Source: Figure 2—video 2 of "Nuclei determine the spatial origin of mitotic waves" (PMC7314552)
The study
The authors load cycling cell-free extract of Xenopus laevis eggs into thin Teflon tubes, film the cell cycles, and test what sets the place where mitotic waves begin. There are no intact cells; nuclei can form in the extract from added demembranated sperm nuclei.

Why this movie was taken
It belongs to a dose series of importazole, an inhibitor of importin-β transport receptors, used to weaken nuclear import (0, 10, 20, 40 µM). Here the dose is 40 µM, in a 200 µm wide tube with about 250 sperm nuclei/µl. Green is GFP-NLS, which nuclei import in interphase and which is no longer localized to nuclei in mitosis. Two views of the tube are stacked: grey above (probably bright-field; the caption does not say) and green below. The printed clock runs from 0 to 1163.14 min, about 6.2 min between the 189 original frames; images repeat in the file. Scale bar 200 µm.

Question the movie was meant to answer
With import inhibited at this dose, do nuclei, cell cycles and mitotic waves appear in the extract, and if so when and where?

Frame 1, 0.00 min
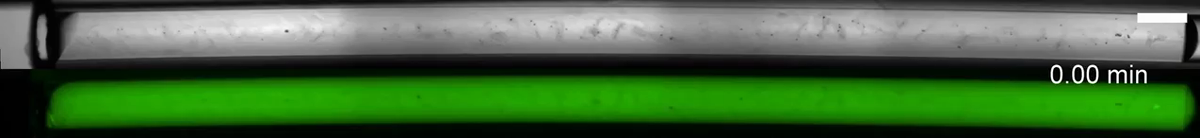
The tube holds undivided egg cytoplasm that can run the cell cycle without cells: cyclin B made from stored mRNA activates Cdk1, mitosis begins, and APC/C then destroys cyclin to restore interphase. From other work, extract proteins and membranes decondense added sperm chromatin and wrap it in an envelope with pores. Importins then carry NLS cargo inside, where RanGTP releases it. Nuclei also concentrate cell-cycle regulators, so they can act as pacemakers from which Cdk1 activation spreads by feedback and diffusion as a mitotic wave. Importazole at 40 µM tests how far this depends on importin-β: weak import should delay or prevent nuclear growth and could alter wave timing and origin.

At time zero no importing nuclei are evident. GFP-NLS is spread through the cytoplasm along the whole tube, as expected before functional envelopes form. That alone cannot distinguish early interphase, mitosis or blocked import. One small, faint spot near one end is slightly brighter than its surroundings; it may be reporter on sperm chromatin or an aggregate, and one frame cannot show import. If the inner diameter is 200 µm, this roughly 4.5 mm column should contain about 35 sperm nuclei, so the near absence of foci probably means that most are not yet remodelled, rather than missing.

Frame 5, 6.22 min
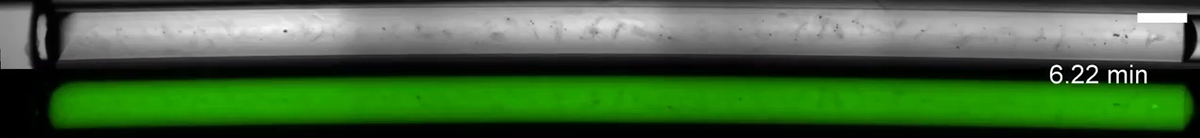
The extract has still not built nuclei that visibly import: GFP-NLS remains spread through the cytoplasm along the whole tube, with no new foci and no front of change travelling along it. Underneath, cyclin B is probably accumulating while extract proteins remodel the sperm chromatin and membranes begin to gather on it, but none of this can be seen here.

The faint spot near one end persists, so it is a real object rather than noise. It has not clearly brightened or grown, so it could still be an aggregate or chromatin that binds a little reporter. Dark particles near it have shifted only a few micrometres, and not all in the same direction, which suggests slight settling or flow of the cytoplasm.

In uninhibited extracts, visible import commonly takes tens of minutes to develop, so six minutes without it cannot yet be credited to importazole.

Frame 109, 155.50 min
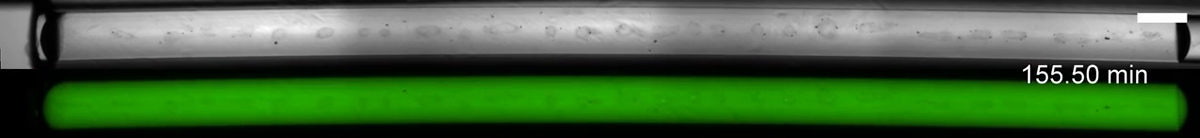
The extract is sorting its cytoplasm, and one structure may already have gone through a nuclear cycle. The spot near one end triples its area and doubles its contrast by 50 min, then collapses by about 62 min. Slow growth and loss within about 12 min fit a nucleus that imported and then entered mitosis; a dispersing aggregate remains possible. Nothing else in the column does this, and no front of movement crosses the cytoplasm at that time.

Between about 80 and 130 min, scattered dark material gathers into some 20 rounded or oblong patches, mostly 60-100 µm long, near the tube's midline. They change little afterward. In other interphase extracts, microtubule asters and dynein gather organelles into cell-like units, so microtubules probably drive this too. Many patches are slightly dim in GFP-NLS, suggesting that packed membranes exclude reporter or block light; they are not import-filled nuclei. Sperm chromatin may lie inside, but cannot be seen.

A few barely brighter specks at about 150-155 min might be early import. Such a long delay fits strong importazole inhibition, although unmarked cycling remains possible.

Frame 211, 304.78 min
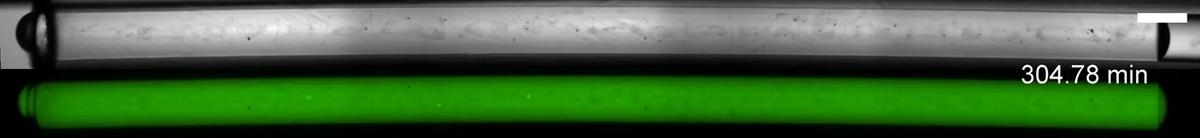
The extract now builds importing nuclei and carries a wave through its whole cytoplasm, so 40 µM importazole has delayed and weakened import rather than abolished it. The faint specks at 155 min were probably early import: small GFP-NLS foci, typically under 20 µm across and up to about 16 at once, brighten across much of the column by 180-230 min, many in or beside the organelle patches, which suggests that sperm chromatin organizes those units.

At about 250 min the cytoplasm itself begins to move. A disturbance starts inside the column, about 40% of the way from the bulging end, and runs both ways at about 50 µm/min, reaching both end regions by about 285-295 min and shifting particles tens of micrometres outward as it passes. That speed fits mitotic waves in uninhibited extract, about 60 µm/min (PMC11237086). Nuclei lose reporter before or as this front reaches them; those just beyond the middle persist longest, to about 275 min, and a few weak ones nearer the far end fade earlier. The front therefore probably marks mitosis, whether entry or exit.

Small foci return from 286 min, about 35-40 min after the front, and by 305 min lie mainly in the bulging-end half, consistent with re-entry into interphase.

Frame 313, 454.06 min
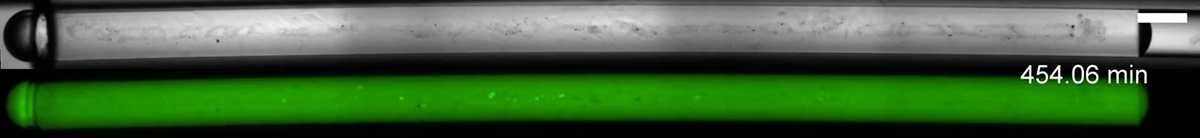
The extract completes a second round of nuclear import and loss and starts a third, so it keeps cycling in 40 µM importazole. Nuclei reform first in the half nearer the bulging end; by 355-373 min GFP-NLS foci extend well into the far half. Nuclei near both ends lose reporter by about 380-392 min, while those just beyond the middle persist longest, to about 411 min.

A second front of cytoplasmic movement supports a real wave. It starts at about 390 min near the place of the first, about 40% of the way from the bulging end, and runs both ways at about 55-65 µm/min, reaching both end regions by 420-435 min. Weak far-end nuclei fade up to 40 min before it arrives, so their loss alone maps the wave poorly; import may run down early there, or mitosis may start before the movement.

Foci return at 423-429 min just short of the middle, again about 35 min behind the front, and spread both ways by 454 min. Successive fronts are about 135-145 min apart at any one place, presumably one Cdk1-APC/C cycle. Brighter, clustered foci suggest improving import and perhaps daughter nuclei, though divisions are not resolved. Near the far end, organelle patches merge into one large aggregate.

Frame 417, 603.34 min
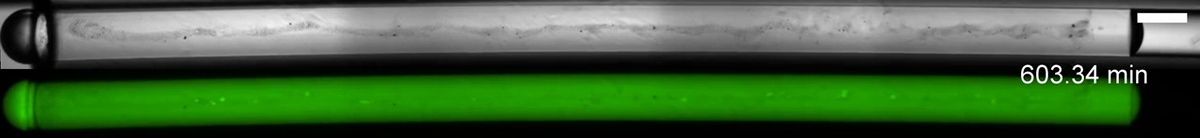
The extract completes its third round of import and loss and is partway through a fourth, with mitosis again starting inside the column and travelling both ways. The first nuclei to lose GFP-NLS, at 466-473 min, lie just on the bulging-end side of the middle; others toward the bulging end follow by about 504 min. One nucleus well into the far half stands out until 529 min, larger and brighter than before, probably because its later mitosis gave it longer to import, and is gone by 535 min.

A third front of cytoplasmic movement starts near mid-column at about 505 min and reaches both end regions by 540-553 min, at about 55-60 µm/min, some 110-120 min behind the second. Nuclei return from 541 min where it began, then toward both ends. From 572-578 min the central ones lose reporter first, while foci toward both ends remain at 603 min.

That nuclei reform in the order of each front, about 30-45 min behind it, ties the movement to the cell cycle rather than to drift. Organelle patches meanwhile join into a nearly continuous midline strand, probably through microtubule-based transport, so cell-like partitioning is failing while the Cdk1 oscillator persists.

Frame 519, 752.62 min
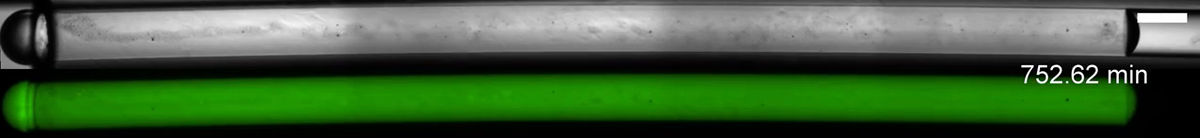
The extract finishes its fourth round and runs a fifth, while the wave's origin moves toward the far end. A fourth front of cytoplasmic movement starts at about 606 min, roughly 60% of the way from the bulging end, and runs both ways at about 43-54 µm/min, reaching both end regions by about 650-668 min; nearly all nuclei have lost GFP-NLS by 628 min. Foci return just beyond the middle by 647 min, at mid-column by about 660-670 min, and across the bulging-end half by about 700 min.

A fifth front appears at about 662 min, some 70% of the way along, only about 80-90 min after the fourth near mid-column. It shows one clear arm, toward the bulging end, and moves more slowly, about 23 µm/min. Nuclei lose reporter shortly ahead of it, beyond the middle by 670 min and in most of the bulging-end half by 746 min.

The organelle strand dissolves as this front passes. A weakened mitotic wave could do this, but so could apoptosis, which travels at about 27.5 µm/min in extract (PMC11237086); no caspase or Cdk1 reporter separates them. The far end shows no nuclei and its strand, dispersed after the fourth front, does not reform, so that region has probably stopped first.

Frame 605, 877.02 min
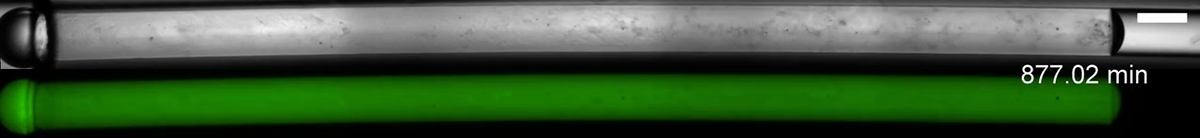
The extract finishes its fifth round and starts no other. The last two faint nuclei, near the bulging end, lose GFP-NLS by about 778 min as the slow front arrives there at about 780 min. After every earlier front nuclei returned within about 30-45 min; now none returns during the following 95 min, nor does another front of movement form. Broad, slightly bright patches near mid-column keep their place while particles drift past them, so they are not nuclei making a sixth attempt.

Interphase organization fades too. The last organelle strand, near the bulging end, breaks into a few patches by 784 min and is nearly gone by about 810 min, without reforming. Meanwhile fine dark clumps become more evident in the far half, and a branched network thickens beside the far meniscus, probably aggregating membrane or protein.

From about 750 min GFP-NLS also begins to dim several times faster than before, by about 14% here, starting slightly earlier toward the far end. A change in the extract therefore accompanies the stop. Apoptosis, energy depletion or arrest in mitosis could explain it. The far meniscus retreats about 60 µm while the bulge swells out of view, so the column is mostly moving along, whatever water it loses.

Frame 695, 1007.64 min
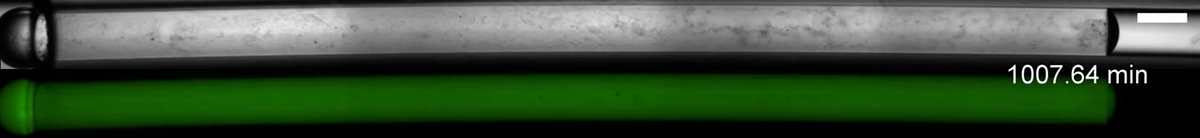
The extract stays without importing nuclei for another 130 min, and no front of movement crosses its cytoplasm. Each earlier round brought both, so the cycle has very probably ended rather than continued out of sight of the reporter. Because nuclei imported through about five rounds at this same importazole dose, inhibition alone does not easily explain the stop; ageing, energy loss or apoptosis is more likely, perhaps with the inhibitor adding to it.

The cytoplasm also looks inactive. Organelle clumps, mostly beyond the middle, darken slightly but scarcely move or regroup, which suggests slow aggregation rather than transport along microtubules.

GFP-NLS loses roughly a quarter of its signal along the whole column, without the order of a wave. Before about 750 min it dimmed only about 2% per 100 min; now it dims about 20% per 100 min. Steady bleaching should not speed up so much, so reporter breakdown or a chemical change such as falling pH is a better guess, although a weaker lamp cannot be excluded. Mitotic arrest, import-dead interphase and death remain indistinguishable.

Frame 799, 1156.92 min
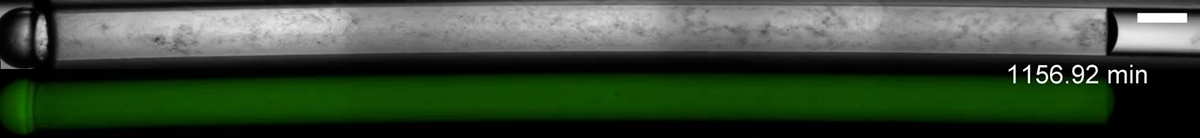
The extract remains stopped: no nucleus imports and no front crosses the column, so about 400 min, roughly three or more earlier cycle lengths, have now passed since the last clear loss of GFP-NLS from nuclei. That makes a merely prolonged interphase or mitosis unlikely. The absence of cytoplasmic fronts also argues against oscillation without import, although neither sign shows in which state the cytoplasm ended.

One change is local. Near the bulging end, where the last organelle strand broke up, a clump darkens and gains material by about 1080 min, then holds steady. Clumps elsewhere barely move, so this is probably slow aggregation or settling rather than renewed microtubule transport. GFP-NLS keeps dimming everywhere together, at about 11% per 100 min, slower than in the previous interval but still far faster than while the extract cycled.

At 40 µM importazole, then, nuclei, cycles and cytoplasmic waves did occur, but import began late and stayed weak and patchy, and the wave origin lay inside the column and shifted toward the far end between rounds. Whether the inhibitor caused each of these needs the lower doses.

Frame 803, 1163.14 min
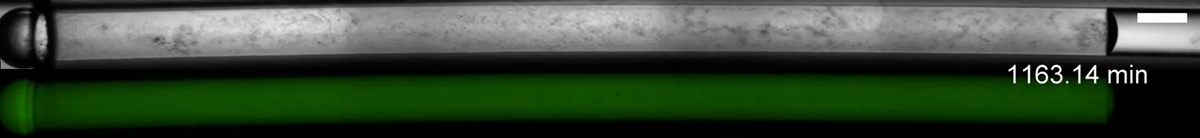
The extract does not change visibly over these last six minutes: GFP-NLS stays diffuse along the whole column, no nucleus imports, and the organelle clumps keep their shapes and places. So short an interval could not by itself separate arrest from a slow phase, since earlier rounds lasted about 80-145 min, depending on round and place. It simply ends the recording in the state held since the last clear loss of reporter, roughly 400 min ago.

The lack of clump movement fits cytoplasm without active microtubule transport, probably because energy or other components have run down, although neither ATP nor Cdk1 activity is reported here. The remaining diffuse GFP-NLS, about half of what it was before the fast dimming, shows that some reporter is still present, so its complete loss does not explain the missing nuclei. Whether envelopes are absent, as in mitotic arrest, or present but unable to import remains open.

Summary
Undivided egg cytoplasm cycles as Cdk1 drives mitosis and APC/C destroys cyclin. Around sperm chromatin it builds nuclei that import GFP-NLS in interphase and release it in mitosis. Here, in 40 µM importazole, the reporter stayed almost entirely diffuse at first; one spot near an end grew until about 50 min and was lost by 62 min, perhaps a single early nucleus. Organelles gathered into cell-like patches at about 80-130 min, probably along microtubules. Possible import appeared at about 150 min and clear small nuclei at 180-230 min.

Five rounds of import and loss followed, ending near 275, 411, 532, 628 and 746-778 min. Each was accompanied by a front of movement through the cytoplasm, beginning at about 250, 390, 505, 606 and 662 min. The first four ran from inside the column toward both ends at about 43-66 µm/min; the fifth showed one arm, toward the bulging end, at about 23 µm/min. Fronts recurred locally every 80-145 min, and after each of the first four, nuclei re-imported about 30-45 min later. Meanwhile the patches fused into a strand that dissolved as the last front passed, and was gone by about 810 min. No nuclei and no front appeared afterward through 1163 min, while GFP-NLS dimmed to about half. The cause and final cell-cycle state are unknown.

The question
Yes: nuclei, repeated cycles and waves all appear. Import is absent along most of the column at first, clear by 180-230 min, and back mainly in the bulging-end half at 304.78 min. GFP-NLS loss alone maps the waves poorly, because nuclei are few and some fade well before the front. The cytoplasmic movement shows them better: four two-armed fronts, at 250-295, 390-435, 505-553 and 606-668 min, then one arm at 662-780 min. The origin lies inside the column, about 40% of the way from the bulging end in the first two rounds, near the middle in the third, 60% in the fourth and about 70% in the fifth. Speeds match known mitotic waves, but the movement is not a Cdk1 reporter, so graded local timing could still contribute. Frames at 1007.64 and 1163.14 min show neither import nor movement. Attributing the delay to importazole requires the lower doses.

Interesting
1. Organelle patches form before clear nuclear import and outlive several rounds, though they later fuse. Cytoplasmic partitioning may need little import. I am fairly sure of the order but not the mechanism. Labelled microtubules and DNA, with nocodazole or dynein inhibition, would test it.

2. The wave origin stays inside the column and shifts toward the far end, and nuclear loss need not follow the same order: in the fourth round it begins near the middle, while the movement begins beyond it. The pacemaker may change as nuclei differ in import, or loss and movement may mark different steps of mitosis. Confidence is high for the fronts and moderate for the mismatch. A Cdk1 FRET sensor beside GFP-NLS, in replicate tubes with and without sperm nuclei, would map the true phase.

3. Cycling ends without lengthening: the last intervals are shorter than the first. The last front is about half as fast as the others, dissolves the organelle strand for good, and is followed by a several-fold faster loss of GFP-NLS signal. It may be a failing mitotic wave or an apoptotic one, which travels at about 27.5 µm/min in extract (PMC11237086). I am confident of the sequence and unsure of the cause. Caspase, ATP and Cdk1 reporters, plus late addition of an energy mix, would separate these.

